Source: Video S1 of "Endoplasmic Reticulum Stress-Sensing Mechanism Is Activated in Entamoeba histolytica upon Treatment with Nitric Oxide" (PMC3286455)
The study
The authors expose trophozoites of the parasitic amoeba Entamoeba histolytica to nitric oxide, using the donor sodium nitroprusside (SNP), and examine the endoplasmic reticulum (ER), gene expression and metabolic enzyme activities.

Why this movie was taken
It is the untreated condition, with no SNP added, filmed for comparison with a treated movie. The trophozoites express GFP-KDEL-FLAG, a green fluorescent protein carrying the KDEL retrieval signal, used as a marker of the ER; here it is shown in grey, brighter where there is more signal. The amoebae are embedded in a type I bovine collagen matrix, a 3D support used because they are highly motile, and a coverslip was placed on top just before imaging. Spinning disc confocal, 40x objective, Z-step 0.5 µm, single panel. One stack was taken every minute for 1 h, but the file has only 10 frames (about 9 distinct) and no printed clock, so the time between frames is uncertain. Scale bar 30 µm.

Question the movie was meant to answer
How is the ER marker distributed in a living, untreated amoeba, and does this distribution change during filming?

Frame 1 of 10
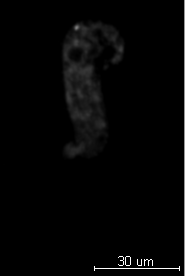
This untreated *Entamoeba histolytica* trophozoite carries an ER that extends through nearly its whole body: GFP-KDEL-FLAG fills the elongated cell, roughly 48 µm long, as a dim, uneven mesh from end to end. The KDEL signal causes escaped reporter to be retrieved to the ER, so the signal maps the lumen where secreted and membrane proteins fold. Earlier photobleaching work argued that this amoeba's ER is a continuous compartment, although it can look vesicular; one frame cannot test that continuity here.

The trophozoite crawls by actin-driven cytoplasmic flow and blebbing, so its ER must deform with a constantly changing cell. Its stretched body, hooked at one end and with a small knob at the other, suggests a motile state, but the direction of travel is still unknown. The marker is excluded from a round region about 5 µm across near the hooked end, either the nucleus or a large vacuole. The larger dark space beside it could be a vacuole or simply medium enclosed by the curling lobe. One small spot is much brighter, perhaps locally concentrated ER or a reporter aggregate.

Nitric oxide can modify protein thiols and disturb folding and metabolism. This cell provides the baseline: does ER distribution hold steady without that stress?

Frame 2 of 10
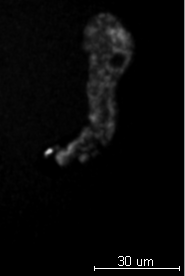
The trophozoite has reshaped its whole body, and its ER has gone with it, keeping an end-to-end mesh. The hooked end has opened into a broad, rounded lobe, while the opposite end has drawn out into a thin, bent, knobbed tail. This suggests a leading lobe and a trailing uroid, with actomyosin contraction probably driving cytoplasm forward, although the cell has stretched and shifted sideways more than it has advanced.

GFP-KDEL-FLAG enters the lobe and the tail, so neither end loses its ER. Within this frame it is strongest along the thin tail and one flank of the lobe, which display scaling cannot explain; ER may be packed into the squeezed rear. The mesh as a whole looks brighter and crisper, but focus or display scaling could explain that. The larger dark space vanished as the hook opened, favouring enclosed medium over a vacuole. A round exclusion of about 5 µm persists, now near the other flank and rimmed by marker, as expected for a nucleus whose envelope joins the ER; a vacuole remains possible.

A very bright particle now lies just beyond the tail. It may be shed material, but nothing links it to the earlier spot.

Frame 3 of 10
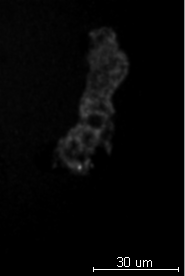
The trophozoite has redistributed its cytoplasm toward the end I called the tail, and the ER has moved with it. The broad lobe has narrowed and drawn back about 5 µm, while the thin, bent tail has become a wide, ragged lobe. This weakens my earlier front and uroid assignment: the cell may be reversing polarity, or contracting and refilling its rear, whose torn-looking projections would still suit a uroid. Actomyosin pressure could drive either.

GFP-KDEL-FLAG still forms a mesh from end to end. It looks dimmer, but focus or bleaching could explain that, so it does not show ER loss. The marker now outlines a round exclusion of 5–6 µm near the refilled end, with smaller ones beside it. Several exclusions suggest vacuoles, common in this endocytically active amoeba, with ER squeezed between them. The largest may be the earlier exclusion carried about 20 µm by flow, or a different organelle; its identity as the nucleus remains unsettled.

The bright extracellular particle is gone from view, and a smaller bright spot inside the ragged lobe cannot be linked to it.

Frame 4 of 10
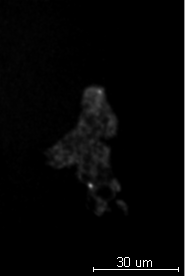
The trophozoite has now moved its whole body toward the ragged end, which supports the polarity reversal suggested earlier: the body's centre has shifted about 16 µm that way, the former broad lobe pulling in by about 20 µm while the opposite end has reached about 14 µm further. This corrects my reading of that end's projections as uroid-like, since it now leads. The cell also branches, with a side lobe near where the ragged lobe lay and new growth beyond it, perhaps as actomyosin pressure pushes cytoplasm into competing protrusions between collagen fibres.

The ER follows, with GFP-KDEL-FLAG meshed through the body and side lobe. It is about 1.7 times denser in the blunt, retracting end than elsewhere, probably compacted there, and patchy in the advancing end. A separate-looking piece there may connect outside the imaged plane, so it does not show ER fragmentation.

A thinly rimmed exclusion, still about 5 µm wide, sits in the advancing end, perhaps the earlier one carried forward; nucleus or vacuole remains open. Bright spots now lie beside it and at the retracting tip, but their origin is unknown.

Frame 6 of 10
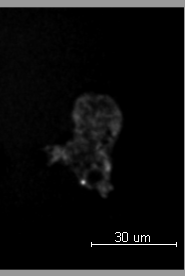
The trophozoite's advance toward the ragged end has stopped, and cytoplasm has refilled the end that was retracting. It happened in two steps. First the blunt tip broadened to about 15 µm and the side lobe thinned while the ragged end stayed extended (frame 5). Then the ragged end withdrew by 4–5 µm and the refilled end rounded into a lobe about 17 µm across. Length fell from 46 to 44 to 37 µm, but the body's centre moved back less than 3 µm, so this is redistribution more than travel. Actomyosin contraction in the ragged end and side lobe, now a frayed projection, probably squeezes cytoplasm into the lobe. Polarity may have reversed again, or the lobe may only be storing displaced cytoplasm.

GFP-KDEL-FLAG meshes evenly through the swollen lobe, so ER enters with the cytoplasm. It is denser in the shrinking side lobe and along the rear flank, perhaps compacted. The isolated piece had already gone by frame 5, withdrawn or out of plane. The rimmed exclusion, still about 5 µm, and its neighbouring bright spot keep their arrangement through both steps, suggesting they are the same structures as before; nucleus or vacuole remains open.

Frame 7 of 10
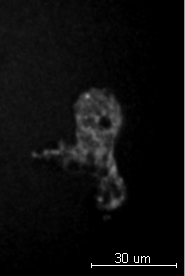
The trophozoite is holding its latest polarity: the rounded lobe stays about 17 µm wide, while the opposite end is now a bulb about 10 µm across behind a narrow neck. With the cell lengthened from about 37 to 43 µm, this suggests the lobe leads, with the bulb as a uroid-like rear held back by adhesion or a collagen gap; a refilling bulb remains possible, since the body's centre has hardly moved. The side lobe has thinned into a beaded projection about 15 µm long, probably a tethered remnant stretched by the body.

GFP-KDEL-FLAG runs through the neck and projection, so ER reaches even these narrow parts. It forms a fine mesh in the lobe but is squeezed around dark, probably vacuolar spaces in the bulb. Higher background makes the overall brightening unreliable.

A sharply dark, round exclusion of about 5 µm now lies in the lobe. More exclusions, dimmer and thinly rimmed, line the rear margin from the base of the projection to the bulb, one of them about 4 µm across. The earlier rear exclusion could be among these, so the one in the lobe need not have travelled there; it may simply have come into plane. Several such spaces point to vacuoles, with at most some of them nuclear. A faint piece beyond the bulb may be shed or connected out of plane.

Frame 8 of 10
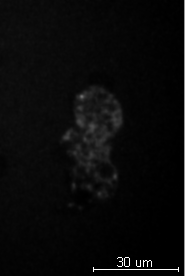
The trophozoite has gathered in its narrow extensions while keeping its rounded lobe about 17 µm wide. The side projection has shortened from about 15 µm to a stub, and the necked bulb has given way to a rear about 16 µm across. Released adhesion and actomyosin contraction could have drawn these parts in, with cytoplasm refilling the rear, so the bulb was not a lasting uroid. The persistent lobe may still lead, but its advance remains unproven.

GFP-KDEL-FLAG still spans the body, so the ER has followed the reshaping. Its mesh looks coarser than in the last frame, around many small dark spaces, probably vacuoles, and is patchy in the rear. Its local contrast is no higher than earlier in the movie, and the whole signal is dimmer, so a different focal plane or bleaching could explain the look without ER fragmentation.

The lobe's 5 µm exclusion is no longer visible, although a small bright spot near the lobe's edge persists. A rimmed exclusion of 5–6 µm lies in the rear with another bright spot beside it. It could be the earlier rear structure, but this spot sits on the opposite side, so the pair cannot be matched. The lobe and rear exclusions may be different organelles, alternately in plane.

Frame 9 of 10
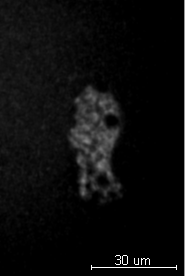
The trophozoite has reshaped with little net travel: it is still about 41 µm long, but its rounded lobe has become angular and ragged, its side stub has merged into the flank, and its rear has split into a thin strand and a broader arm. Local actomyosin contraction could be drawing the rear in around collagen contacts, though the gap between the arms could be vacuoles rather than medium. With the lobe no longer smoothly rounded and not advancing, evidence that it leads is weaker.

GFP-KDEL-FLAG again forms a dense mesh through the body and both arms. The recovered mesh argues against lasting ER fragmentation or bleaching as the main cause of the earlier dim, patchy look; focus or display scaling fits better.

Two round exclusions, each about 5 µm, now appear together, one in the lobe and one in the rear, which supports two separate structures. Trophozoites usually have one nucleus, so at least one is probably a vacuole; which one is unresolved.

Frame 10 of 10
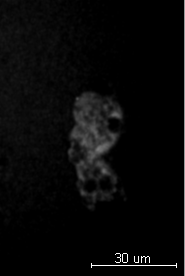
The trophozoite has rounded its lobe again and tightened a waist behind it, while the two rear arms now form one body. Local actomyosin contraction could create this waist as cytoplasm refills both sides, but length stays near 42 µm and net advance remains unclear. A dim bulge on the flank may be a bleb or small protrusion.

The rear now holds two round exclusions, each about 5 µm, side by side and rimmed by GFP-KDEL-FLAG. One lies where the arms were separated, so that gap may have been partly vacuole rather than medium. With the lobe's exclusion there are three, and a single nucleus could account for only one.

The marker looks finer and more diffuse in the lobe, but is concentrated beside its exclusion and along the flank at the waist, perhaps as compacted ER. Overall dimming may reflect focus or bleaching. Across the movie, this untreated cell's ER keeps reorganising with its shape, without lasting fragmentation or collapse; network continuity remains untested.

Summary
This untreated *Entamoeba histolytica* trophozoite kept its ER spread through a body that changed shape throughout. GFP-KDEL-FLAG marks the ER lumen, where secreted and membrane proteins fold. It probably moves with the cytoplasm as actomyosin contraction squeezes one region and fills another. No clock is printed. If the frames sample the hour evenly they are roughly 6–7 minutes apart, but this is uncertain.

The cell began elongated and hooked, about 48 µm long (frame 1). The hook opened into a lobe while the other end thinned to a tail rich in marker (frame 2). Cytoplasm then filled that opposite end (frame 3), and the whole body moved after it while a side lobe formed (frame 4); its centre travelled a little over 20 µm between frames 2 and 4. Travel then stopped. The first end broadened (frame 5), the ragged end withdrew and the cell shortened to about 37 µm (frame 6). A rear bulb and thin side projection (frame 7) were drawn in by frame 8, the rear split in frame 9, and it re-formed behind a waist in frame 10, at about 41 µm. From frame 4 on, the body's centre stayed within about 5 µm.

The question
The ER marker forms an irregular mesh through nearly the whole cell, entering lobes and narrow projections and leaving out round spaces. Its local arrangement changes as the cell reshapes, with denser patches in several squeezed tips and flanks (frames 2, 4, 6 and 10), but its overall distribution does not: the mesh spans the body in every frame. Frame 8 looks patchier than its neighbours, yet its local contrast is within the range of the other frames, and a dense mesh is back in frame 9.

The movie answers the question partly. It shows cell-wide distribution clearly, for one cell. Few frames, shifting focus and uncertain brightness limit finer claims. Continuity of the lumen is untested here, though other work describes this ER as contiguous while looking vesicular (PMC5755502). In the companion movie with SNP, one trophozoite's marker becomes scattered bright puncta from about frame 6, a pattern this untreated cell never reaches. With one cell each, the comparison fits an effect of nitric oxide but does not prove it.

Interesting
1. The trophozoite travelled toward one end (frames 2–4), then stalled and shuffled cytoplasm between its ends. It may be probing the collagen, or held by adhesion or the coverslip. I am fairly sure of the travel and the stall, since the background stays in place, but not of true polarity reversal afterwards. Tracking many cells with labelled actin or myosin II and visible collagen, with and without a coverslip, would test this.

2. Three round exclusions, each about 5 µm, appear in frame 10, and frame 7 also shows several. Most are probably vacuoles, since 85–91% of trophozoites in axenic culture have one nucleus (PMC2500184); those in other frames may be the same organelles. I am confident that there are several exclusions, but not which are nuclear. A DNA dye plus a fluid-phase endocytic tracer, followed in full stacks, would identify them.

3. The marker is often densest in squeezed parts: the thin tail (frame 2), the blunt retracting tip (frame 4), the shrinking side lobe (frame 6) and the waist flank (frame 10). ER may be compacted as cytoplasm is pressed out, or these parts may simply lie better in focus. Confidence is moderate for the pattern and low for the cause. Faster volumetric imaging with a cytosolic reference would separate the two.

